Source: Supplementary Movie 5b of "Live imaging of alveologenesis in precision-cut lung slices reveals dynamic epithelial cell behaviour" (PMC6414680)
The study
The authors cut 300 µm slices from the lungs of young C57BL/6 mice, keep them alive in culture, and film them for many hours to watch how alveoli, the gas-exchanging air sacs, develop after birth.

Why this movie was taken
It is an enlarged 3D view of one region of a larger field (Movie 5a) from a postnatal day 3 slice, with no inhibitor described. The region includes alveolar airspace; no structure is labelled in the frames. Green is EpCAM-FITC, an antibody marking epithelial cell membranes; magenta is SiR-DNA, marking all nuclei, so nuclei without green around them may belong to other cell types. Widefield z-stacks (11 planes, 1 µm apart) were taken every 15 min, deconvolved and rendered as a volume. Single panel, labelled B; the axes show about 85 × 52 × 10 µm; the clock runs from 0:00:00 to 12:45:00 (h:min:s).

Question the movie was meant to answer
What, if anything, do the epithelial cells and the tissue bordering the airspace do over about 13 h?

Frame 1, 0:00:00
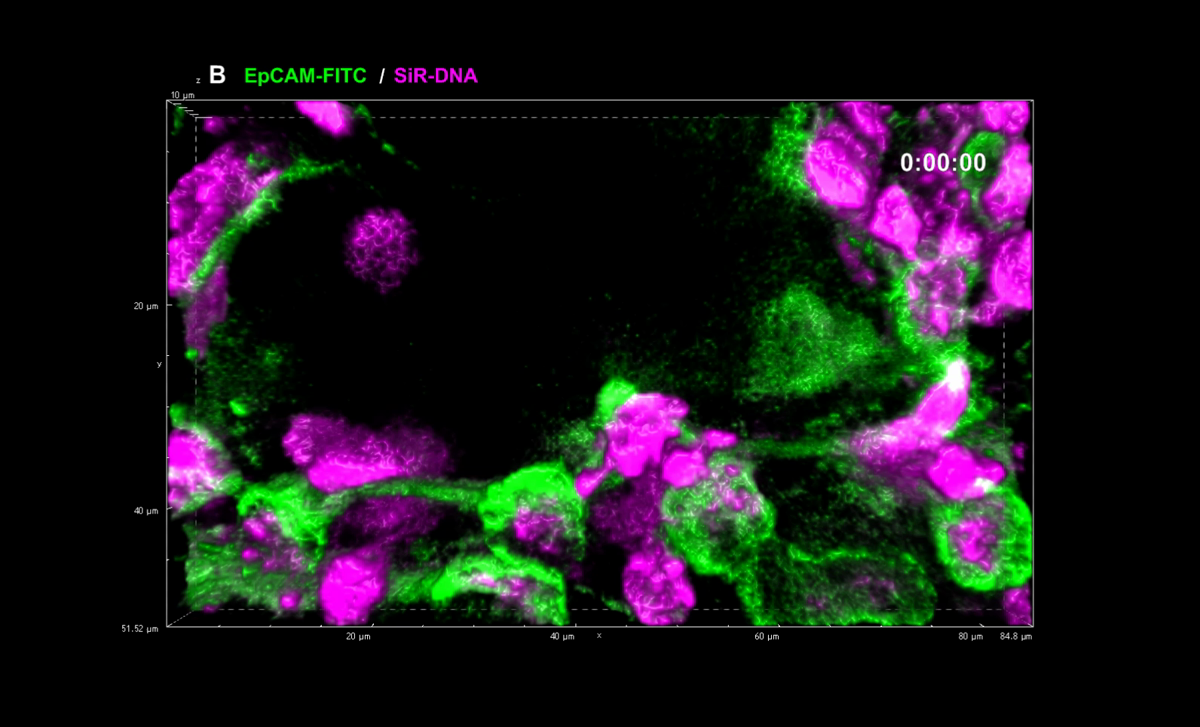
At postnatal day 3, a mouse lung is passing from simple saccules to alveoli, and its epithelium and septal walls must be remodelled to add gas-exchange surface. In such lungs the lining combines cuboidal type II cells, which make surfactant, with very flat type I cells. Beneath it, thick immature septa hold fibroblasts, capillary endothelium and immune cells. EpCAM outlines the epithelium here, while SiR-DNA reports every nucleus, so the movie can test whether epithelial cells stay put, move or change shape, and whether the wall itself is reshaped.

At the start the airspace is open and bordered by a partly continuous epithelium. Along its lower wall, plump, EpCAM-ringed cells, probably type II, are joined by thin EpCAM-positive strands that may be flattened epithelium seen edge-on. Between them, a cluster of nuclei with little EpCAM around it bulges into the lumen, with a small EpCAM-rich cap; it could be a septal crest, but one frame cannot show whether it is growing. The opposite corner is a thick, nucleus-packed septum, probably largely non-epithelial, fronted by a faint EpCAM sheet that may be epithelium viewed face-on. One round nucleus without detectable EpCAM lies apart within the airspace, possibly a macrophage or a shed cell.

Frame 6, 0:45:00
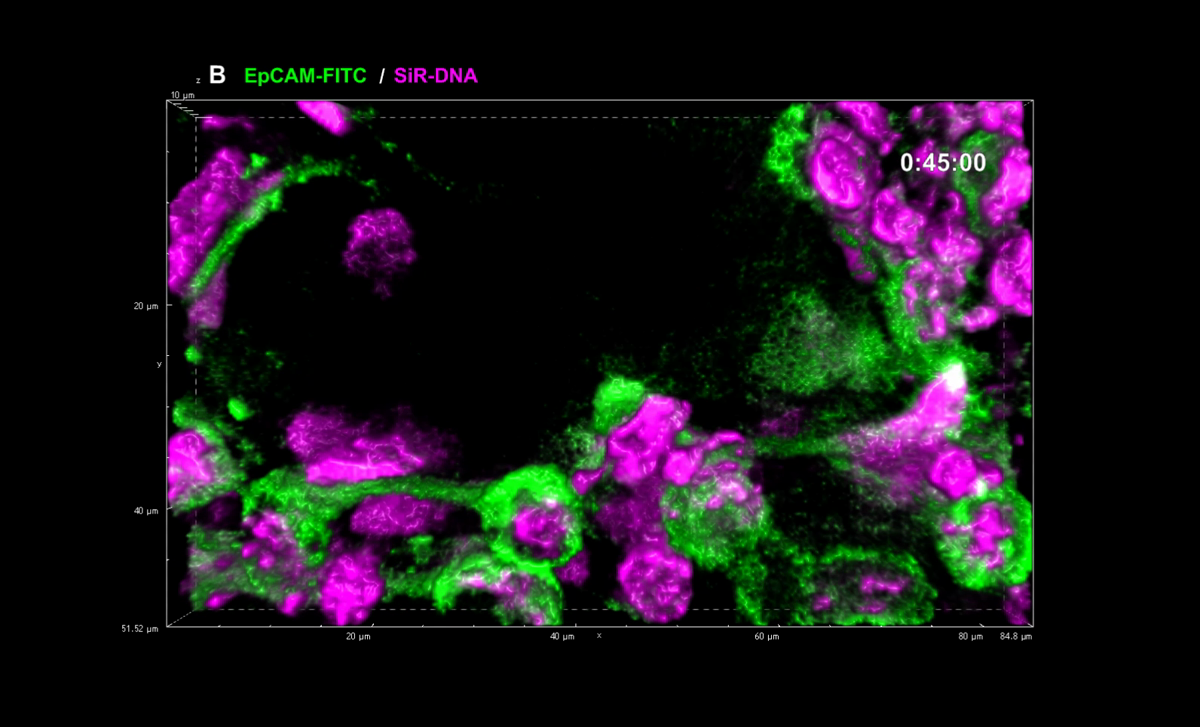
The wall keeps its architecture over these 45 minutes: the plump EpCAM-ringed cells hold their neighbours, the thin epithelial strands still join them, and the airspace stays open. Cell contacts and matrix probably anchor the lining, so any remodelling is slower than this interval.

The one local candidate is the crest, where the EpCAM-rich cap looks broader beside the nuclear cluster. This could be an epithelial cell spreading or rounding up at the tip. However, most of the change came in the first 15 minutes, when nuclei and membranes across the tissue also changed appearance, so a small focal shift could explain it. The crest itself has not clearly advanced.

The isolated nucleus barely moves. That gives no support for an actively crawling macrophage, but a resting macrophage, a shed cell or a cell attached outside the imaged depth all remain possible.

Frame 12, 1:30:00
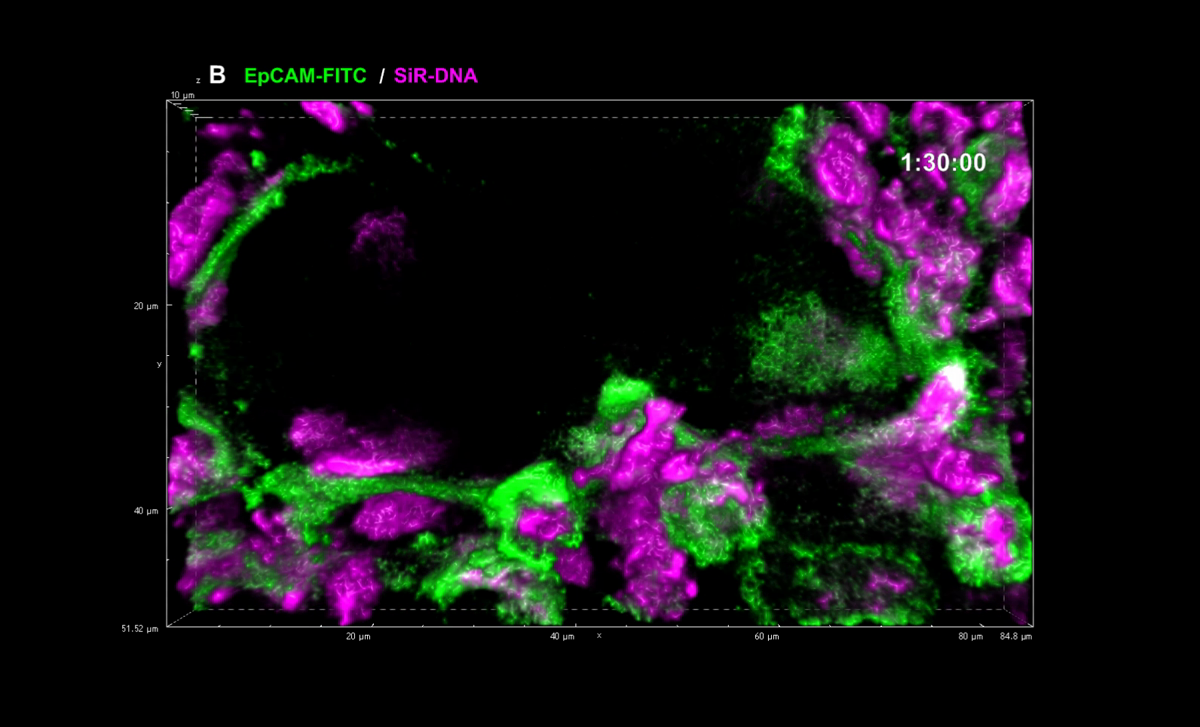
The lining still holds its arrangement: the plump EpCAM-ringed cells, their connecting strands and the thick septum keep their neighbours, and the airspace remains open. Over 90 minutes, no epithelial cell has clearly changed places.

The clearest change is in the EpCAM-negative core. The smooth oval nucleus at the base of the crest becomes uneven from about 1:00, and one or two small, dense DNA granules separate along its side by 1:30. Early nuclear breakdown in a dying stromal, endothelial or immune cell would fit; a second, lobed nucleus sliding into view beside it is the alternative.

The isolated nucleus in the airspace loses about three quarters of its signal since 0:45, far more than nuclei in general, and its visible outline shrinks almost in place without condensing or fragmenting. It is probably leaving the imaged depth. The face-on EpCAM sheet becomes better defined and a nucleus beside the right-hand strand gets clearer, which also fits a depth shift, although the isolated cell could itself be drifting or crawling in depth.

At the crest, the EpCAM cap stays at the tip while the nucleus beside it looks narrower and more EpCAM-positive membrane appears below the cap. A cell may be reshaping between its neighbours, but a different optical slice of it could look the same. The crest has not lengthened into the lumen.

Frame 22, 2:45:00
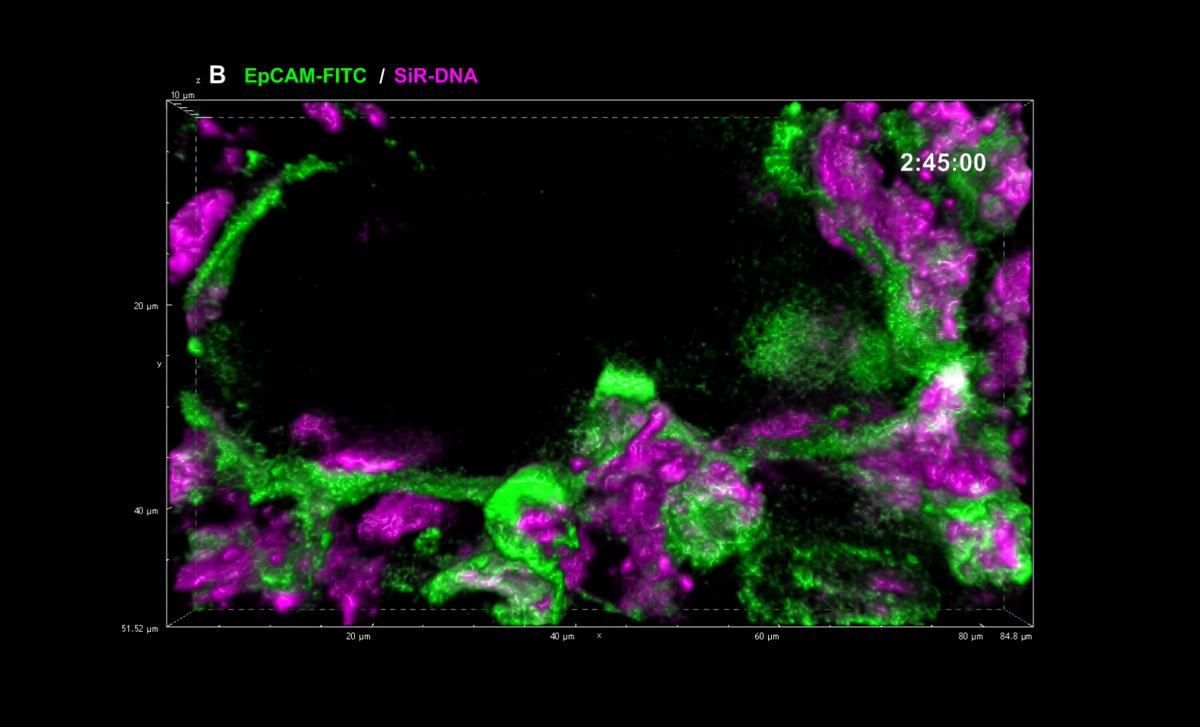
The crest's epithelial cap shows the first sign of outward extension. Its EpCAM-rich top edge moves roughly 1 µm into the lumen over 75 minutes, mostly in one step between 2:15 and 2:30, and the cap broadens slightly. The narrow nucleus beside it draws thinner and the nuclear core's edge recedes by about half a micrometre. That divergence rules out simple sideways drift. Beneath the cap, a grainy EpCAM-positive body becomes more complete, and a thin EpCAM line starts to show along the crest's other flank, so epithelium may be spreading over a core that was largely bare of EpCAM. The abruptness leaves room for a tilted cell coming into view.

At the base of the crest, the once oval nucleus is now a dim patch with about three small, dense granules beside it. This strengthens the possibility that a non-epithelial cell is dying there, though no death marker is present.

The isolated nucleus has almost vanished in place and the nucleus on the lumen side of the lower-left strand dims, consistent with a depth shift. However, SiR-DNA has also weakened across the whole field since the start while EpCAM has weakened much less, so dye loss probably contributes to fading nuclei.

The other plump cells keep their neighbours and the airspace stays open, so movement remains local.

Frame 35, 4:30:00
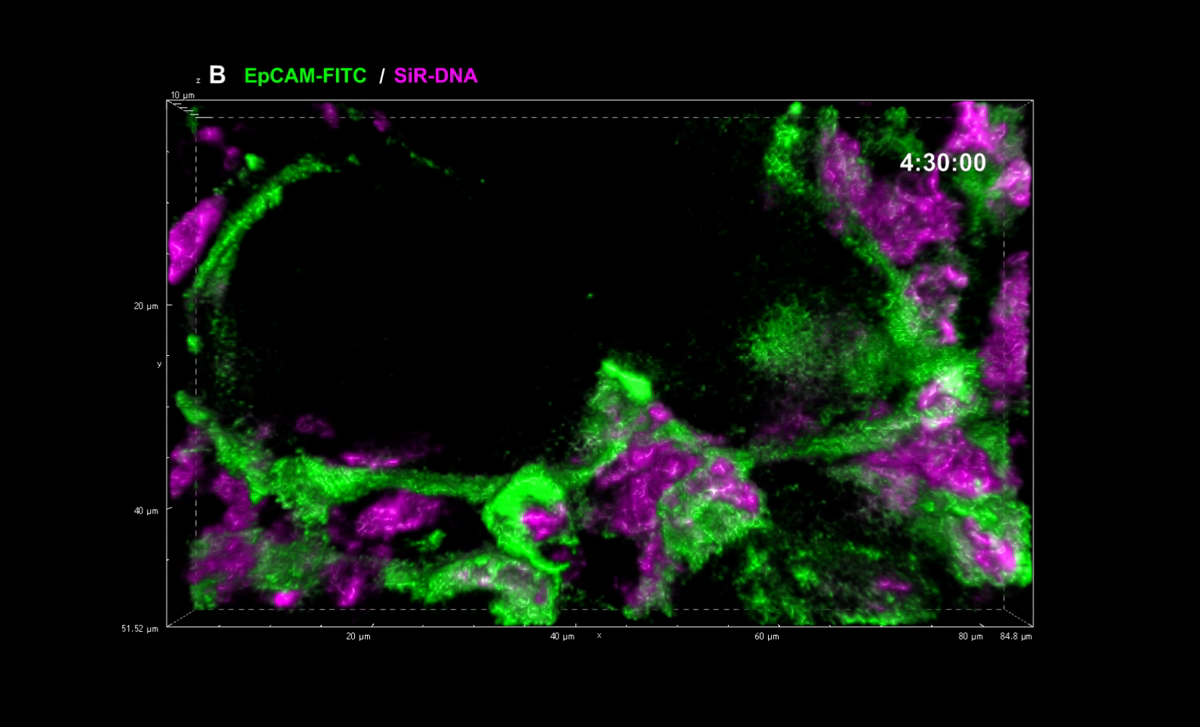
The epithelial cap is reorienting at the crest tip, probably as its cell changes shape. From about 3:15 it tilts progressively: the side facing the large open lumen stays high while the opposite side drops by roughly 1-2 µm, turning a flat cap into a slanted peak. The narrow nucleus beside it shrinks to a small spot, and EpCAM-positive membrane runs more continuously from the grainy body toward the neighbouring plump cell and over the nuclear core. The tip creeps forward by only a few tenths of a micrometre in this interval, bringing its gain since the start to about 1.5 µm. A tilted cell entering the imaged depth could look similar, but the nearby right-hand strand holds its position.

In the thick septum, nuclei at the airspace edge fade, a thin epithelial strand is exposed, and by 4:30 a dark gap separates two nuclei that touched at 4:15. Cells rearranging or a change of depth could open it; septal thinning is not shown. SiR-DNA drops by about a fifth across the whole field at 4:30 while EpCAM does not, so the sudden dimming of nuclei along the strands at that time is an imaging effect and not cell loss.

The other plump cells keep their neighbours, though the one beside the crest looks less round.

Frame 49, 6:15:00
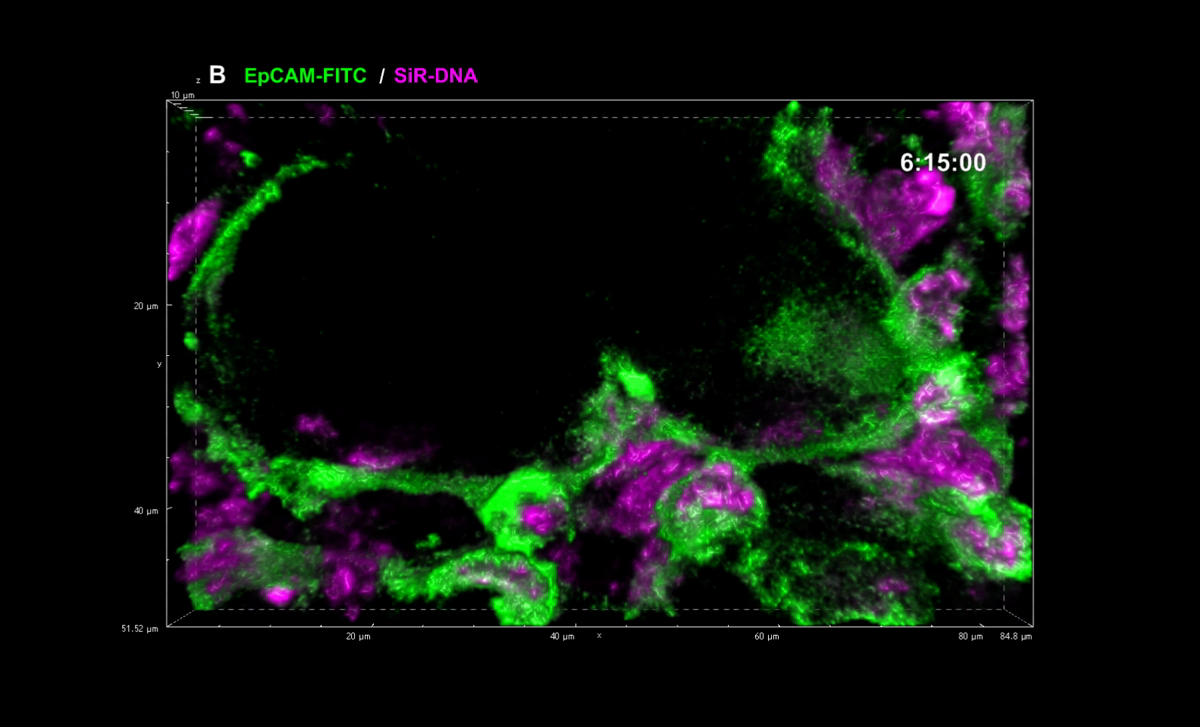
A cell inside the wall probably moves away beneath the left-hand epithelial strand. Its EpCAM-negative nucleus is still distinct at 5:00, shrinks at 5:15 and is almost gone by 6:00, leaving a dark, nucleus-poor space. The strand above, the plump cell beside it and the epithelium below keep their outlines, so a general depth shift or dye loss does not readily explain it; movement of that one cell out of the imaged depth, or its loss, does. It neither divides nor visibly fragments.

Inside the thick septum, another nucleus becomes very bright and compact. SiR-DNA marks a bright rim at 4:45, then a dense body from 5:00 that stays in place to 6:15. It has no clear EpCAM ring, so it is probably not epithelial. Condensing chromatin in a dying cell would fit, as would a compact immune cell entering view. No separation follows that would indicate division.

At the crest, the dense EpCAM patch shrinks and settles toward the side away from the large lumen, while a grainy tip persists on the lumen side and gains about half a micrometre. That tip is now about 2 µm farther into the airspace than at the start, and an EpCAM-positive layer covers nearly all of the nuclear core.

Plump cells beside the crest and in the right-hand wall show fuller EpCAM outlines, probably because their midplanes are better exposed. The lining otherwise holds its arrangement.

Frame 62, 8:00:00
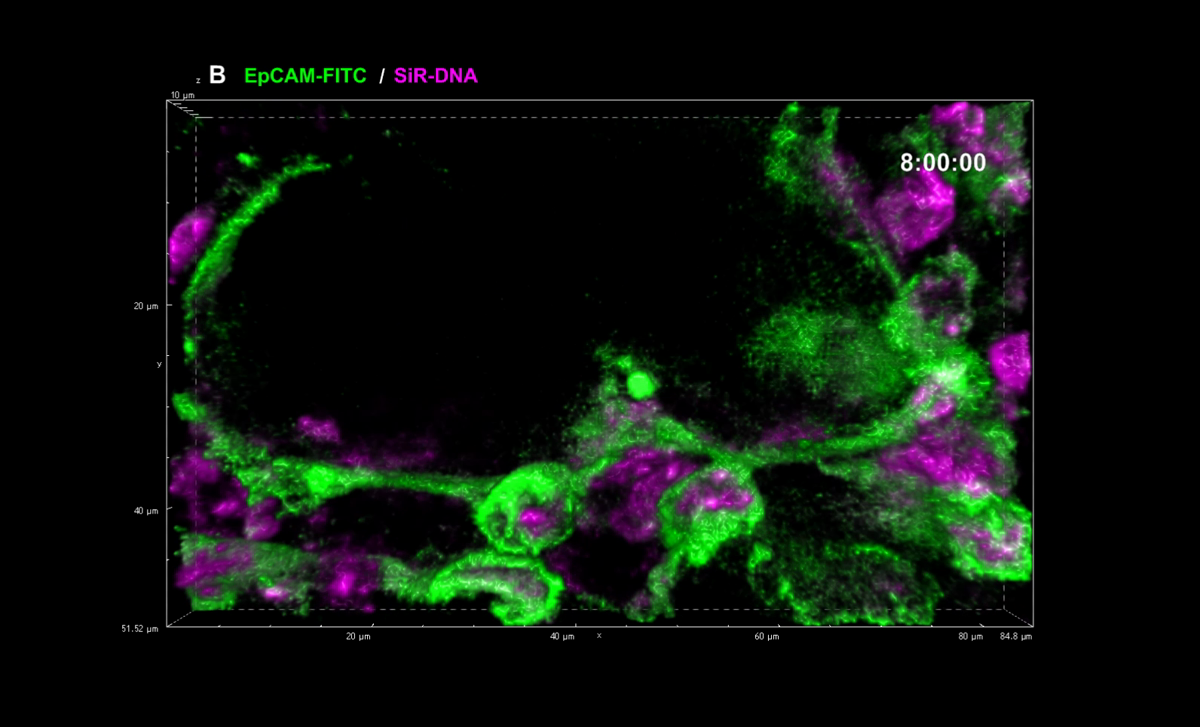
The crest's dense EpCAM patch resolves into a small, nucleus-free sphere. It rounds up from about 7:00 and is a smooth ball roughly 2.5 µm wide by 8:00, holding its place near the tip while the grainy membrane on its lumen side thins. That is too small for a whole cell, so the patch is probably a membrane bleb, a rounded-up protrusion or a cell fragment, sitting on the epithelium that covers the crest. Whether it has detached is unclear. The thin lumen-side membrane adds only a few tenths of a micrometre here, so the tip keeps the roughly 2 µm it had already gained, and the nuclear core stays behind.

In the septum, the bright body dims and merges with a rounded nucleus without fragmenting or dividing, which weakens the cell-death reading. Farther right, an EpCAM-negative nucleus that was already part of a column of nuclei becomes compact and brighter between about 7:00 and 7:30, while the nucleus above it fades. An interstitial or capillary cell may be rounding up or shifting within the wall, though a change of depth could sharpen it.

The plump cell left of the crest gains a rounder, complete outline, probably because its midplane is better exposed. The dark space under the left strand stays empty of nuclei, and the lining keeps its neighbours.

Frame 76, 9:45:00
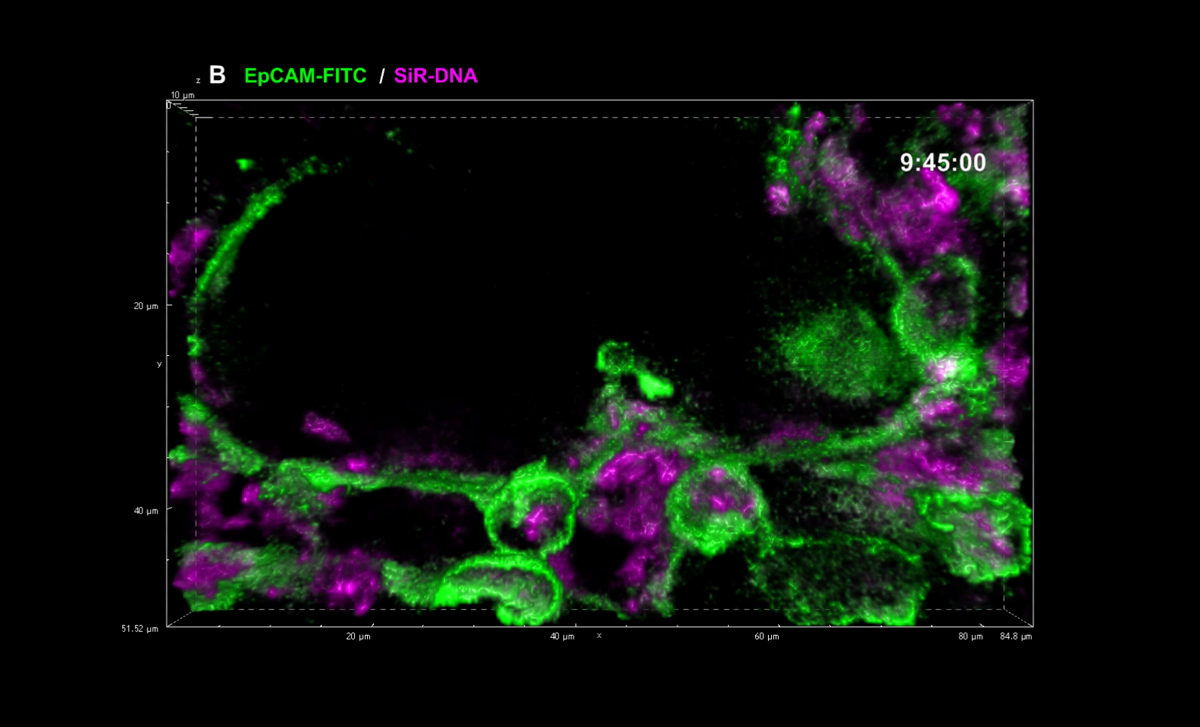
A non-epithelial cell reaches the airspace side of the thick septum. At 9:15 a ragged, EpCAM-negative body of DNA about 5 µm long lies just off the EpCAM-lined edge; by 9:30 it is a compact body against that edge, and by 9:45 it is smaller. A second strip of DNA narrows between this epithelium and the septal nuclei. Such quick changes of place and shape fit crawling leukocytes, possibly crossing the lining, though no immune marker is present and drift through the imaged depth is possible. At 8:45 nuclear signal also returns abruptly to the base of the crest, as if a cell moved back into that stalk.

The crest's EpCAM-rich tip stays active. By 8:15 the smooth ball becomes irregular and then flattens into a wedge. On the side facing the large lumen, the grainy membrane resolves by 9:30 into a hollow loop about 3 µm across, still joined to the wedge. The tip gains almost another micrometre, about 3 µm since the start, while the nuclear core does not follow. A changeable protrusion or bleb fits better than a free fragment.

The plump cell right of the crest carries a ragged EpCAM-rich projection on its side away from the lumen, most distinct at 9:00 and gone by 9:30. It may have retracted. The face-on EpCAM sheet gathers into a rounded body about 10 µm wide, so it is probably the surface of a plump epithelial cell. The lining keeps its neighbours.

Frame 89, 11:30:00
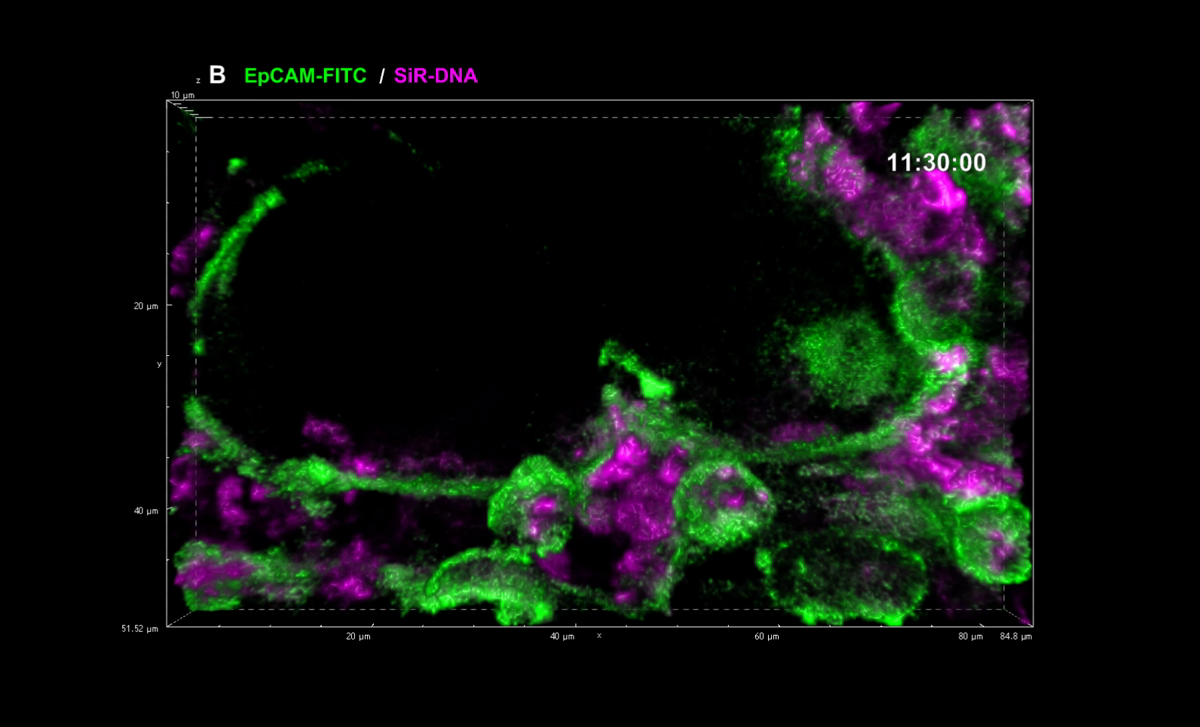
Non-epithelial cells probably pass through the wall near the lower-right plump cell. At 10:15 a dense, smooth, EpCAM-negative nucleus about 4 µm long appears in the tissue between epithelial cells, with a thin strand and a lobed mass of DNA lying beyond it, between and below the epithelial cells. All were absent at 10:00. At 10:30 the dense nucleus is smaller but in nearly the same place, and by 11:00 little of either remains. This sudden arrival and stretched, lobed shape suggest migrating leukocytes, or cells briefly held in a capillary; movement in depth rather than along the wall is likely, and a brief tissue shift is possible.

Between 10:15 and 10:30 the adjacent plump cell changes from an angular body to a round ring around a clear nucleus, and it stays rounded to 11:30. It may have been relieved of local deformation as the lobed DNA below it withdrew, but a changed optical level could produce the same outline, as probably happens in the plump cell left of the crest, whose lower outline weakens.

At the crest, the hollow loop collapses gradually into a slanted strand still joined to the wedge. This supports a flexible protrusion. It holds the roughly 3 µm it has gained since the start without extending further in this interval, and the nuclear core below still does not advance.

